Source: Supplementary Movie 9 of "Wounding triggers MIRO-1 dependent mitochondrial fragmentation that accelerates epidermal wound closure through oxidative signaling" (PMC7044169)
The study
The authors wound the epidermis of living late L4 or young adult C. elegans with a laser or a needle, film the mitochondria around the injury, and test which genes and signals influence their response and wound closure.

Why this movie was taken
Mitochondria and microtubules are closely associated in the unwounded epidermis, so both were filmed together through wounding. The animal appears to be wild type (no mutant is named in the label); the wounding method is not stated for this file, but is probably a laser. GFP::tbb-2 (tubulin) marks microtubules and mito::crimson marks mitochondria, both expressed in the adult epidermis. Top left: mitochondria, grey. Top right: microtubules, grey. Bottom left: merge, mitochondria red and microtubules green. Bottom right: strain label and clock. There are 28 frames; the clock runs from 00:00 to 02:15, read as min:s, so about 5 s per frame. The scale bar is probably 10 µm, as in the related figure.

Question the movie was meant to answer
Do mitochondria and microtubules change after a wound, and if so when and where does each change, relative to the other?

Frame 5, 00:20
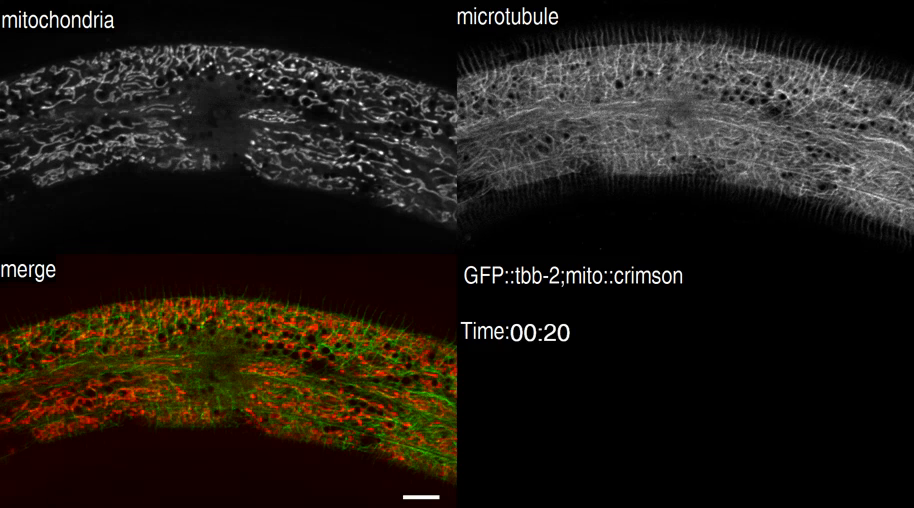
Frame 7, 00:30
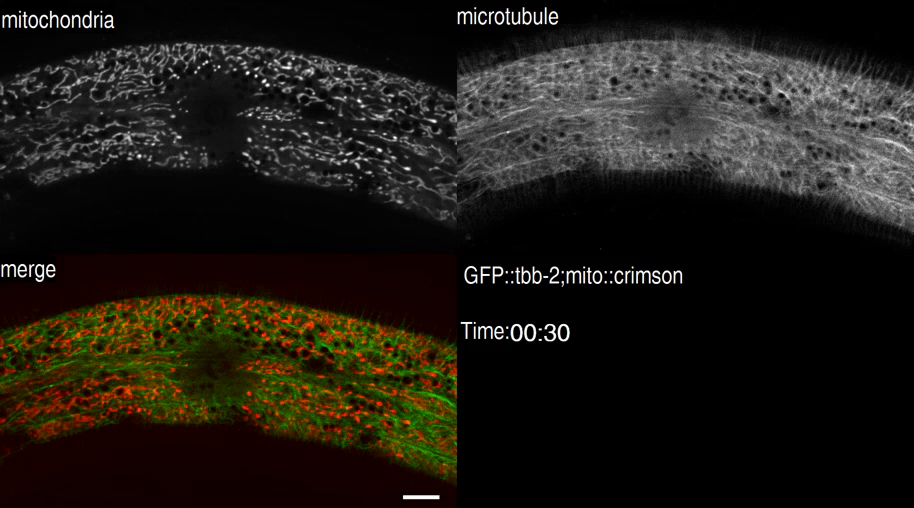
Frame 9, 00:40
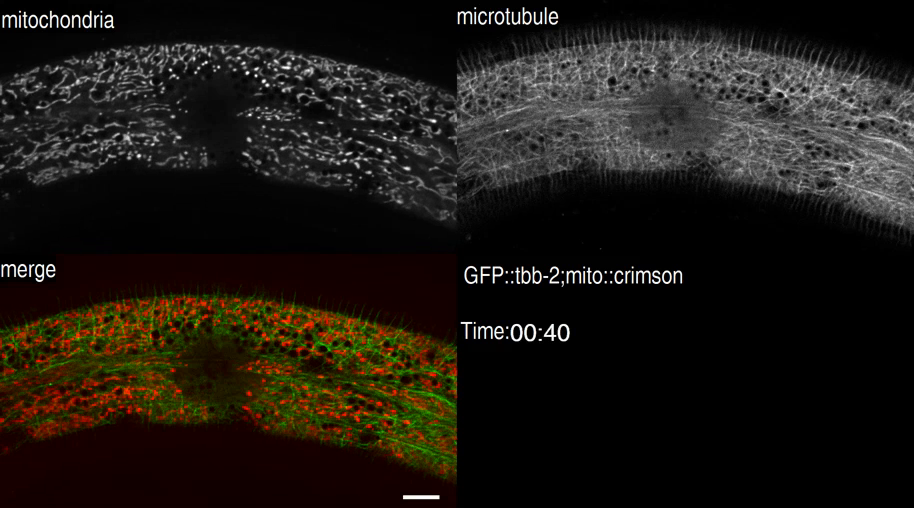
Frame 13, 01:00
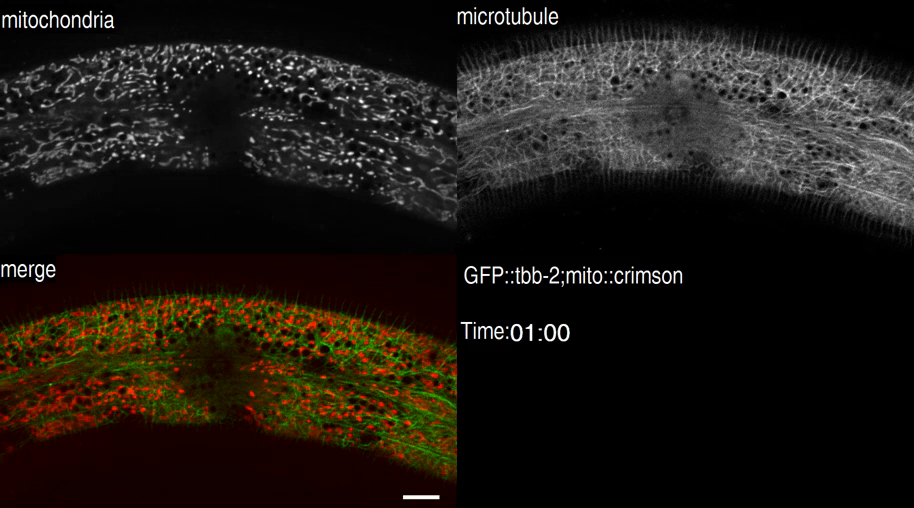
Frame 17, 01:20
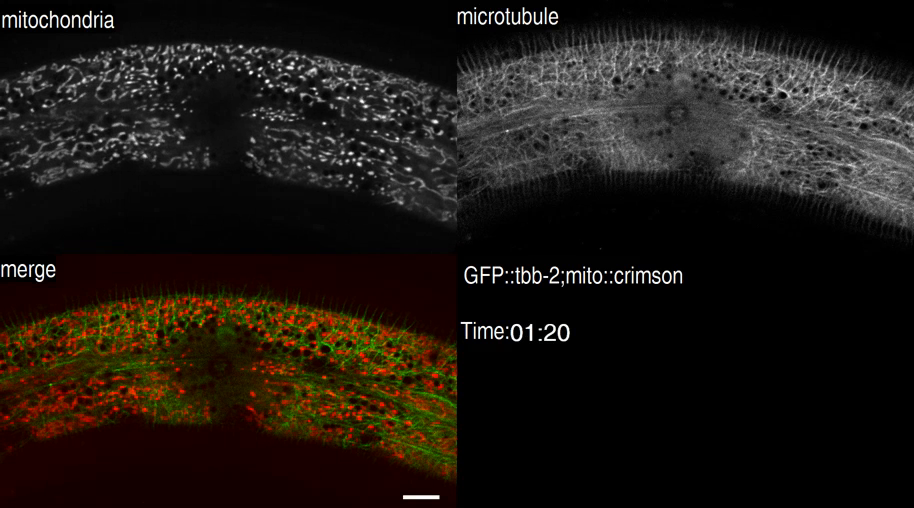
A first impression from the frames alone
The microtubule-loss front slows as a diffusing signal would, then stops. The disc lengths in the notes (about 12, 17, 25, 31, 36 and 40 µm at 00:20, 00:30, 00:40, 01:00, 01:20 and 01:40) give length squared over time since wounding that is roughly constant, near 20 µm²/s. That is diffusion-like rather than constant-speed spread. The same rule would predict close to 50 µm by 02:15, but the disc stays just over 40 µm from about 01:40, so something seems to stop it. Taken naively as r² = 4Dt, the effective coefficient is about 1 µm²/s, which is slow for a free small messenger. A buffered or consumed signal, a larger protein such as a severing or destabilising factor, or a slow threshold response are all possible. The arrest could reflect resealing, signal decay, or a resistant boundary. The sizes are by eye from one animal, and the step near 01:30 coincides with a tissue shift.

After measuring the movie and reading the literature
Wound's microtubule-free zone widens ever more slowly
In the one worm that could be measured, the zone around a skin puncture that loses its microtubule fibres widens at about 0.4 µm per second at first and about 0.1 µm per second two minutes later; the curve cannot show that a diffusing signal causes this, and a complete stop is not seen.

Missing tests come first. This is one animal. The only other wounded tubulin movie opened could not be measured, and by eye its dim zone changed little after about 8 s. There is no calcium reporter or perturbation, so the cause is untested.

What is seen: after the puncture, fine tubulin structure disappears from a widening zone. I tracked where it ceased to match the pre-wound image and calibrated widths with artificial filament-free discs. Width along the body rises from 12 µm at 00:20 to 28 at 01:00, 36 at 01:40 and about 38-41 at the end. Speed falls from 0.38 to 0.21 to 0.12 µm/s. Raw widths slow at every threshold. Deceleration is the claim I keep.

The diffusion law is undecided. After calibration the exponent is 0.31-0.35, but raw widths give 0.44-0.59, so neither a square root nor sub-diffusion is shown. Saturating and decaying-source curves fit at least as well, and ranking depends on the wound time. That time is uncertain because the tubulin image at 00:15 repeats the previous one, whereas the mitochondrial image there is new and already wounded. No diffusion coefficient can be taken from such a threshold front.

The stop is also undecided. From 100 to 130 s width gains only 0.08±0.02 µm/s, near the reader's plateau, and then rises 3.5 µm in the last frame. The left edge slows more than the right, but late slopes differ by only 1-1.7 standard errors, and left growth is not zero. The upper edge is flat by 40 s, although persistent vesicles may hide loss there. Downward, the zone meets the edge of the imaged tissue, which flattens area. The suspected step near 01:30 is absent in area.

I favour, at about 0.4, a stimulus graded with distance and limited in reach; a decaying diffusing source, loss limited by microtubule dynamics (early speed per side is of the order of published growth speed), and a sustained source remain open.

The source paper's Supplementary Fig. 4g draws this zone at 30 and 120 s, larger at 120 s, and plots one distance per animal. Growth is in print; the slowing is my addition. Taffoni et al. describe regrowth and an orthoradial web in the same tissue, not this front in the passages read. The value is modest. Tubulin and calcium filmed together in several animals, for longer and with an exact wound time, would decide.

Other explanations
(1) Sustained point source with free diffusion, square-root law. For: raw exponents 0.44-0.59; right side fits well; nearly flat width²/time if t0=10 s. Against: calibrated exponents 0.31-0.35; the left falls 2-3 µm below extrapolation; saturating curves fit better in raw widths. About 0.15. Even if true, r²=4Dt gives no coefficient for a threshold front of unknown source strength.
(2) Brief, decaying source with a threshold. For: RMSE 0.77-0.86 µm at t0=12.5-15 s, among the best. Against: parameters poorly bound and dependent on t0. Predicts slowing and arrest with no barrier. About 0.2.
(3) Rate set by the microtubules themselves after an immediate signal. For: early speed about 0.2 µm/s per side is of the order of published plus-end growth in this tissue, 0.26-0.35 µm/s. Against: growth speed is not shrinkage speed, and slowing needs a further cause. About 0.15.
(4) Focus, motion, bleaching or body edge as the main cause of slowing. Body edge truncates area from about 40 s; body-axis width is much less affected, and far-field normalisation handles bleaching. About 0.05.
(5) Global switch-off such as resealing near 100 s. For: late width is nearly flat for 100-130 s. Against: slowing is already clear by 60-100 s, and the upper edge is flat by 40 s (with the vesicle caveat). About 0.05.

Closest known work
Nearest: PMC7044169 (source; passages and figure opened). Same: this wound, the loss zone, larger at 120 than at 30 s. New here: frame-by-frame slowing in one animal.
PMC7043892 (Taffoni 2020, opened): GFP-tagged TBB-2 after 405 nm wounding of the same epidermis; growing and retracting tips, EB1 recruitment, orthoradial web by 10 min. Passages read do not measure an expanding loss zone.
PMC5053806 (Chuang 2016, passages opened): comet speeds 0.35 and 0.26 µm/s in this epidermis; no wound front in passages read.
PMC7855202 (review, passages opened): how microtubule dynamics regulate closure is little understood.
PMC7895973 and PMC8476025 (abstracts only): Ca2+ and hole closure in MCF7 cells; damage zones around laser wounds.
Seven searches found no measurement of this front; the search covers titles and abstracts only.

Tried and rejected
Local contrast maps: noisy, and the puncture ring adds false texture. Area-equivalent diameter: truncated by body edges. Claim of sub-diffusive exponent: dropped, because it depends on the additive calibration (0.31-0.35 calibrated, 0.44-0.59 raw). Claim that only one side stops: weakened, late slopes differ by only 1-1.7 standard errors. Choice among decelerating laws: ranking changes with wound time. Movie 10 correlation and contrast: both failed. The synthetic control tests sharp edges only; a graded edge was not simulated. Standard errors treat frames as independent and so are likely too small.

